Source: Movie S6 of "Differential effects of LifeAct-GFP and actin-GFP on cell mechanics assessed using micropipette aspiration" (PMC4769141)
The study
The authors label actin in live human mesenchymal stem cells with either LifeAct-GFP (a small F-actin-binding peptide) or actin-GFP (GFP fused to actin itself), detach and round up the cells, suck them partly into a glass micropipette, and ask whether each label alters how the cell deforms.

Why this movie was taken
It shows one cell transfected with an actin-GFP plasmid, in brightfield only, so the GFP is not visible here. The cell is at the left and the micropipette (inner diameter 7–8 µm) enters from the right. A 50 Pa tare pressure holds the cell, then suction of 0.76 kPa is applied at 0.38 kPa/s and held. The methods give one image every 2 s for 3 min, but the file holds more distinct frames than that, so its exact timing is uncertain. The caption gives a 10 µm scale bar; none is evident in the first and last frames.

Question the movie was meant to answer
How do the cell body and its surface inside the pipette change over time under constant suction?

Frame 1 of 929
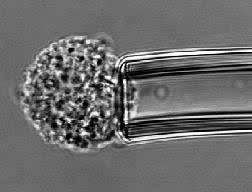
The system is a human mesenchymal stem cell taken off its substrate, so it has lost its adhesions and probably its stress fibres, and has rounded up. In cells in this state, a thin actin-myosin cortex under the plasma membrane generally holds the surface under tension, while cytoplasm, organelles and nucleus make up a viscous and elastic interior. Folds and blebs typically store spare membrane. Suction pulls a patch of this surface into the pipette, and the growth of that tongue reports how cortex and interior yield: a quick elastic response, then slower creep as actin crosslinks detach and filaments turn over. The experiment asks whether GFP-fused actin, which can assemble into filaments, changes that behaviour; brightfield cannot show the actin itself.

At present the cell seals the pipette mouth and is barely deformed. Its body is nearly round, about 20 µm across judging by the bore, and densely packed with granules, probably vesicles and other organelles, that hide the nucleus. Pale, granule-poor bulges on its margin may be small blebs. Only a shallow cap, roughly 2 µm long and shorter than the pipette radius, has entered. That fits the 50 Pa holding pressure, with the cortex still resisting, though a single frame cannot show whether the suction ramp has begun.

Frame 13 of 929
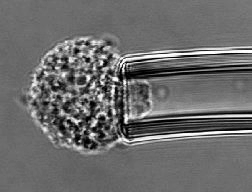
The cell is now yielding to the suction: its surface tongue has grown from about 2 to 5 µm, past the pipette radius. The tongue hardly moved at first, then advanced within about ten frames, so the cell was probably still under holding pressure at the start and the 0.76 kPa ramp began during this interval. This probably combines the quick elastic stretch with early creep, as cortical crosslinks start to slip.

The whole body takes part. Granules mid-cell and the rear margin have shifted toward the mouth, and the free side has become blunter and slightly conical, suggesting that cortex and interior transmit the pull across the cell. The tip is flat with rounded corners and contains granules. A membrane detached from its cortex would more likely bulge as a clear, round bleb, so cortex and cytoplasm probably entered together. The tongue looks paler than the body, perhaps because it is thinner or larger organelles lag behind. The bleb-like bulge beside the pipette persists, so some spare surface may remain unused.

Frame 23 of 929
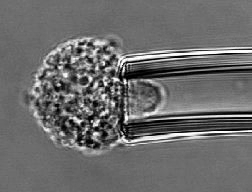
The cell's membrane is probably starting to separate from its actin cortex at the front of the tongue, which lengthens from about 5 to nearly 8 µm, roughly one pipette diameter. The advance is a single step between two successive images, probably 2 s apart; the apparent pause before it is one image repeated. Since the ramp should take 2 s, suction is probably near its full 0.76 kPa. In other human mesenchymal stem cells, membrane leaves cortex at a median of only about 0.15 kPa (PMC4255193).

The flat tip has become a dome, as expected when pressure is balanced by tension in a curved surface. The pale rim about 1 µm wide is probably an optical fringe along the membrane, so its width does not measure a gap. Better evidence comes from the paired actin-GFP movie of this cell (S7): the label reached almost to the tip one image earlier, but now ends about 1.5 µm short of it and is densest farther back. A short delay between the channels could exaggerate that gap.

In the body, the rear margin shifts toward the mouth by under 1 µm, much less than the tip, so deformation is concentrated near the pipette entrance. The bleb-like bulges persist, so the cell has not visibly spent this spare surface.

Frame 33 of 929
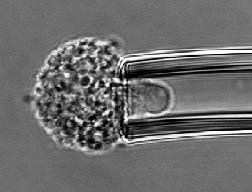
The cell is extending a bleb into the pipette: its tongue gains about 1.7 µm and reaches roughly 10 µm, a smaller gain than the previous two of about 2.5 µm. The front of the tongue is turning smooth while granules stay behind, as when membrane lifts off the cortex and cytosol flows in faster than organelles can follow. A similar clear front, ahead of a sharp granular edge, appears in the paper's unlabelled control cell with a single bleb (S1).

The paired actin-GFP movie (S7) supports this. A dense actin band lies several micrometres behind the tip, probably the old cortex, while fainter label already extends toward the new membrane. That label may be soluble actin or newly assembled filaments; the signal does not separate them. The pale rim keeps its width of about 1 µm, as an optical fringe at the membrane would, and so says nothing against detachment.

The rear margin moves about 0.5 µm or less toward the mouth and away from a small dark body behind it, perhaps a tethered bleb or debris. Bleb-like bulges remain. The cell advances in one step between repeated images, so the pauses carry no biological meaning.

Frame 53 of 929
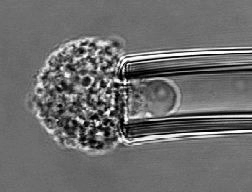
The cell's bleb keeps advancing but has begun to slow: the tongue gains about 1.3 µm over twenty frames, reaching roughly 11 µm, against about 1.7 µm in the preceding ten. It moves in two steps of about 0.7 and 0.5 µm. With one image per 2 s, growth has fallen to about 0.3 µm/s. Rising membrane tension, and actin returning beneath the membrane, could both oppose the suction.

Most of the new length lies in the smooth zone, while granules stay near the mouth. In the paired actin-GFP movie (S7), a dense actin band crosses the tongue at this boundary, some 7 µm behind the tip. It is probably the old cortex, left at the base of the bleb and restraining the organelles while cytosol passes. Label in the zone ahead is already about three quarters as bright as the cortex at the rear of the cell. An entering nucleus is therefore an unlikely cause of the smooth front. The pale round spot seen through it belongs to the pipette or the optics: it lay at the same place in the empty bore before the cell arrived.

The large vacuole-like organelle moves only about 0.4 µm toward the mouth, and the bleb-like bulges persist.

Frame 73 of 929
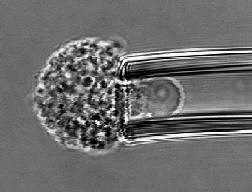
The cell's bleb is growing more slowly: the tongue gains roughly 0.7 µm, against about 1.3 µm over the previous twenty frames, and nears 12 µm. The second of its two small advances is the smaller. Such deceleration under constant suction fits membrane tension, friction with the pipette wall and perhaps a new cortex that together increasingly oppose the pull.

The smooth front takes most of the new length, while the granular contents follow by only a few tenths of a micrometre. The paired actin-GFP movie (S7) still shows the dense actin band ahead of the granules, so the old cortex probably has not been dismantled at the bleb's base. Label ahead of this band is a little brighter than before, as expected if actin is re-entering or assembling there, though more soluble actin would look the same.

In the main body, the vacuole-like organelle moves only about 0.2 µm, and the bulge beside the pipette persists, so visible deformation remains concentrated in the tongue.

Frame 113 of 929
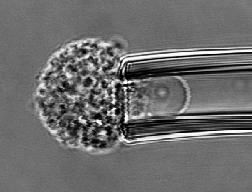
The cell's bleb keeps lengthening, with the tongue gaining about 1.2 µm to reach roughly 13 µm over these forty frames, about 8 s. That is about 0.6 µm per twenty frames against 0.7 µm before, in small, nearly even advances, so growth has slowed only slightly.

Nearly all the new length is smooth and lies ahead of the granules, whose front edge advances by only about 0.4 µm. Cytosol therefore probably fills the front while a network holds the organelles back. In the paired actin-GFP movie (S7), the dense actin band stays at this boundary, which makes the old cortex the likeliest barrier. The front is now almost nine-tenths as bright as the cortex at the rear of the cell, so actin keeps accumulating in the bleb. A rebuilt cortex would stiffen it, but no separate bright layer is resolved beneath its membrane.

The rear margin retreats roughly 0.3 µm, suggesting that the body supplies the added volume, while the vacuole-like organelle hardly moves and the bulge beside the pipette remains.

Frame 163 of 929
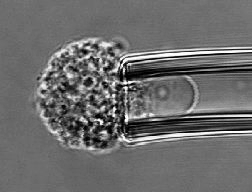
The cell's bleb grows at a nearly steady pace: the tongue gains about 1.5 µm over fifty frames, or 10 s, and reaches roughly 14.5 µm. That is about 0.6 µm per twenty frames, no slower than before, and the small advances show no trend. Suction is therefore still well above what the membrane and any new cortex can balance, and resistance to flow of membrane and cytosol probably sets the rate.

Granules remain near the mouth and nearly all the growth lies ahead of them, as if cytosol filters past. The paired actin-GFP movie (S7) explains the sorting: dense actin still spans the tongue just ahead of the granules, probably as the old cortex, and lines the wall back to the mouth. The smooth front is now about as bright as the rear cortex. This fits actin returning into a bleb, as reported in other human mesenchymal stem cells (PMC4255193), although soluble actin-GFP contributes an unknown share.

The rear margin retreats about another 0.3 µm, consistent with the body supplying volume, while the vacuole-like organelle and bulges hold.

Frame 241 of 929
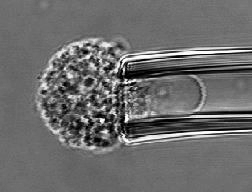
The cell's bleb keeps growing, but more slowly: the tongue gains about 1.4 µm over 78 frames and reaches roughly 16 µm, or about 0.35 µm per twenty frames against 0.6 before, without stalling. The advance now bends toward a limit, as in a viscoelastic solid whose tension gradually approaches the applied suction. In related experiments, undifferentiated human mesenchymal stem cells were fitted by such a model (PMC4255193).

The added length is again almost wholly smooth front, so cytosol continues to pass the held granules, whose front edge creeps forward by only a few tenths of a micrometre. In the paired actin-GFP movie (S7), the dense actin band at the base creeps with them. The old cortex thus seems to yield slowly under load instead of being dismantled, while the front stays about as bright as the rear cortex. New actin beneath the bleb membrane is a likely brake, but reserves of membrane or friction along the wall could also limit it.

The rear margin and vacuole-like organelle barely move. This needs no other volume source, since the added tongue is only one or two percent of the body. The bulge beside the pipette persists.

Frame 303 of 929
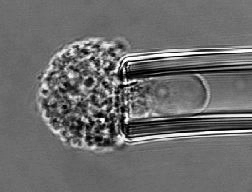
The cell's tongue keeps decelerating: it gains about 0.9 µm over 62 frames, roughly 12 s, and reaches nearly 17 µm, or about 0.3 µm per twenty frames against 0.35 before. The advance comes in small increments with no pause or jump, so neither a new detachment nor a sudden cortical failure is apparent. Rising tension in the bleb's membrane and in any new cortex probably takes up more and more of the suction.

Nearly all the new length again lies in the smooth front, with granules held near the mouth. The paired actin-GFP movie (S7) still shows actin concentrated at this boundary and throughout the front, so the base of the bleb remains a barrier to organelles but not to cytosol or soluble proteins.

The vacuole-like organelle is almost stationary. The bleb-like bulges on both sides of the pipette look less distinct at the end; the cell may be starting to draw on this spare membrane, but a focus shift could explain it.

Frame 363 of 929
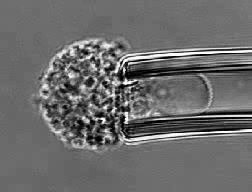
The cell's tongue is still creeping, now very slowly: it gains about 0.6 µm over sixty frames and reaches just over 17 µm. That is slightly under 0.2 µm per twenty frames against 0.3 before. The dome advances gradually, with no jump or retraction. The bleb has therefore neither detached further in a visible step nor been pulled back, as happens to many small free blebs once myosin acts on their new cortex; here the sustained suction opposes retraction.

Granules remain packed near the mouth, so the small gain again lies mostly ahead of them. In the paired actin-GFP movie (S7), the dense band at the base lies at the front of these granules. Old cortex therefore remains the best candidate for what holds the contents back while cytosol moves past.

The bulges beside the pipette sharpen again during this interval, and the lower one then fades once more. The blurring at frame 303 was thus probably focus, and my suggestion that the cell was spending this spare membrane loses support.

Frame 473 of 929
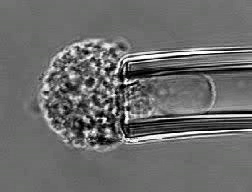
The cell is close to stalling but still creeps: its tongue gains about 0.6 µm over 110 frames, some 22 s, and nears 18 µm. That is roughly 0.1 µm per twenty frames, against slightly under 0.2 before. The tip advances by tiny increments without jumping or recoiling, so tension in the bleb's membrane and probable new cortex now nearly balances the suction.

Granules stay near the mouth, their front edge creeping only a few tenths of a micrometre, and most of the gain lies ahead of them. A faint curved edge can be made out at the lower rear of the smooth zone. In the paired actin-GFP movie (S7), the dense actin band crosses the tongue at about this place, so the edge is most likely the base of the bleb, where old cortex persists as a scar. A nuclear envelope or organelle border is less likely, because neither would need an actin-rich band.

The bulges on both sides of the pipette are still present, so visible surface reserves have not been exhausted. The dark body behind the cell swings sideways, as a loosely tethered bleb or debris would, while the rear margin holds.

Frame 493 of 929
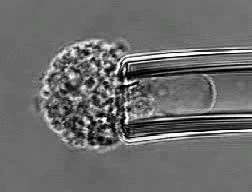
The cell hardly changes over these twenty frames, about 4 s. Its tongue stays close to 18 µm, and any gain is at most about 0.1 µm, no larger than the uncertainty in reading the edge. That fits the very slow creep seen before, but the interval is too short to tell it from a complete stall. The domed tip neither jumps nor recoils, so the bleb's membrane, with whatever cortex lies beneath it, still bears the suction, with no sign of sudden failure or of myosin-driven retraction.

The granules near the mouth stay put. The faint curved edge at the lower rear of the smooth zone also persists, matching the actin-rich band in the paired actin-GFP movie (S7), as a lasting scar of old cortex at the bleb's base would. In the body, the vacuole-like organelle and rear margin hold. The upper bulge looks fainter at the end, but the granule texture changes with it, so focus is the likelier cause than loss of spare membrane.

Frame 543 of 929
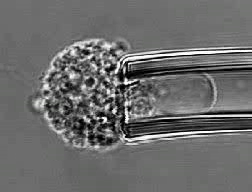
The cell is nearly at a standstill in the pipette. Its tongue gains at most about 0.2 µm over fifty frames and stays near 18 µm, so tension in the bleb's membrane and probable new cortex now almost balances the suction. Any remaining creep is barely measurable, and the smooth dome shows no sudden yielding or recoil. The granules near the mouth and the curved edge at the base of the smooth zone hold their places to within about 0.2 µm, so the stalled contents are hardly being drawn in further.

The visible change is at the rear: in the last image or two a pale, round body about 2 µm across appears against the margin. A bleb could inflate this quickly where the membrane leaves the cortex, but the dark body already lay at this spot, so it may instead have swung or drifted into focus, or a separate particle may have arrived there. A faint thread appears nearby at the same time, perhaps debris or a membrane tether. Whether this body belongs to the cell remains open.

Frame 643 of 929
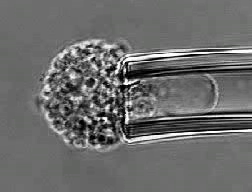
The cell still creeps, but barely: its tongue gains about 0.2-0.3 µm over these hundred frames, or 20 s, and stays near 18 µm. The advance is spread across the interval and too small to show a change in rate. Tension in the bleb's membrane and probable new cortex almost balances the suction, with only slow yielding left. The dome keeps its curvature and does not recoil, and the granules near the mouth and the curved edge at the bleb's base move by no more than about 0.2-0.4 µm. In the paired actin-GFP movie (S7), the actin-rich band at that base is still present after two minutes of suction, so the old cortex has not been cleared away.

The pale round body behind the cell separates from the margin, drifts away in steps and is gone by the end, leaving no visible dent in the rear surface. It was therefore probably a free vesicle or debris, though a shed bleb is possible. A dark body remains at the margin afterwards, so the dark body had probably not simply swung into focus as the pale one.

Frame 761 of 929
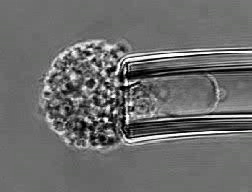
The cell's surface gives way locally at the leading tip: a second, small bleb emerges from the middle of the dome, while the tongue itself stays near 18 µm, gaining about 0.2-0.3 µm. A slight bump appears at about frame 723 and grows over the next images to roughly 1 µm long and nearly 2 µm wide, within about 6-8 s.

The original bright edge persists across the bleb's base. In the paired actin-GFP movie (S7), the strong signal ends at this edge and only faint label enters the bleb, roughly a tenth as bright as the tongue, although so small a bleb will read too dim. Membrane has therefore probably separated from a layer that stays in place, or cytosol is escaping through a small hole in it. Sustained suction may have broken membrane-cortex linkers one by one, though myosin-driven internal pressure could also contribute.

This suggests that the tip of the first, large bleb has rebuilt a load-bearing cortex from which membrane can detach again. A LifeAct-labelled cell from the same study (S2, S3) shows more vigorous repeated blebbing, with actin-outlined blebs ahead of a persistent old cortex. Here the granules at the base stay nearly in place.

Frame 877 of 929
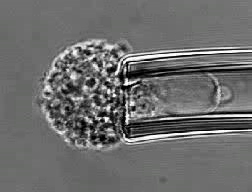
The cell's tip bleb keeps inflating, then nearly plateaus. It grows from roughly 1.3 to 1.9 µm long within the first twenty frames and only to about 2.2 µm over the next hundred, while widening to about 3 µm. Most of the growth thus falls within about 10 s of the first bump, with a slow remainder over the next 20 s. Membrane tension and the limited inflow of cytosol probably slow it; a new actin cortex may also be forming beneath its membrane. In the paired actin-GFP movie (S7), label in the bleb is faint, around a sixth of that in the tongue, and shows no clear rise after the first growth, so there is no evidence yet for strong actin recruitment. The bleb does not retract, as sustained suction and a still incomplete cortex would both allow.

The old dome edge still crosses the bleb's base and advances by at most about 0.2 µm, so most of the cortex holds while the membrane yields locally. The broadening base favours membrane peeling away from its cortical linkers over outflow through one fixed small hole. The granules behind stay put, so probably mostly cytosol fills the bleb.

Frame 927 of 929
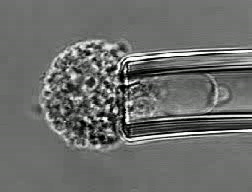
The cell has almost reached mechanical balance in both the tongue and its tip bleb. The bleb stays about 2.2-2.6 µm long, with no clear further inflation and no retraction, so tension in its membrane, possibly helped by new cortex, now probably offsets the pressure that filled it. Its outline changes from rounded to slightly tapered. Early actin assembly could stiffen it unevenly, but focus also shifts, so I would not infer cortical repair from this shape alone.

The old dome edge still spans the bleb's base, which suggests that a separate, load-bearing layer remains there. The tongue holds near 18 µm until the last image, where the edge sits about half a micrometre back; one refocused image cannot establish recoil. The granules stay near the mouth, so the tip bleb has not drawn the held contents forward. The paired actin-GFP movie (S7) still shows dense actin just ahead of them at its end, so the old cortex has persisted behind the rebuilt front throughout. The dark body is again distinct behind the cell, probably loosely tethered.

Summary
A rounded stem cell resists suction with an actin-rich cortex under its membrane, then yields by blebbing. The file holds 94 distinct images, one per ten frames, which fits one every 2 s for 3 min, so frame number divided by five gives seconds. The cell first only capped the pipette mouth (about 2 µm, frame 1). Cortex and cytoplasm entered together to about 5 µm (frame 13); within the next few seconds the membrane probably left the cortex and a smooth, granule-free bleb formed the front (frames 23-33). The tongue reached about 11 µm by frame 53 (10 s), nearly 17 µm by frame 303 (60 s) and about 18 µm from frame 473 (95 s). This slowing fits a viscoelastic solid with a relaxation time near 40 s much better than a single power law. The paired actin-GFP movie (S7) shows a dense actin band, probably the old cortex, persisting at the bleb's base just ahead of the granules and creeping forward about 3 µm, while label in the front rises within about 30 s to match the rear cortex. At about frame 723 (145 s) a second, small bleb emerged at the tip, reaching 2.2-2.6 µm.

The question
Under constant suction, the body loses its round shape early, shortens along the pull by a few micrometres, then hardly changes. The surface inside the pipette enters fast, rounds into a dome, advances as a large bleb with falling speed and almost stops (frames 1, 53, 303 and 543). Late on, a small bleb pushes beyond the dome while the dome's edge holds (frames 761 to 927). The movie answers the descriptive question clearly. The mechanism needs the paired fluorescence, and even that cannot separate filaments from soluble actin-GFP. The pressure is not displayed, and one cell cannot show whether actin-GFP alters deformation. In chondrocytes, actin-GFP did suppress the dependence of stiffness on loading rate (PMC3439462).

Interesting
1. The old cortex stays. In S7 its band remains bright for three minutes, while granules stay behind it and cytosol passes. It may act as a sieve, though friction at the narrow mouth could also hold organelles. Tracer beads of several sizes and a nuclear dye would test this.

2. The tip blebs a second time after about a minute near plateau. The first bleb has probably rebuilt a cortex, from which linkers then break under sustained load; myosin pressure tearing that cortex is an alternative. S7 resolves no separate layer under the membrane. Imaging membrane and F-actin together, with ezrin or myosin inhibited, would separate these.

3. The tongue seems to need more surface than stretching provides. At constant volume I roughly estimate 15% extra apparent area, whereas bilayers typically stretch only a few percent. Visible bulges persist, so finer folds probably supply it. My confidence is moderate; membrane imaging or swelling the cell beforehand would test this.

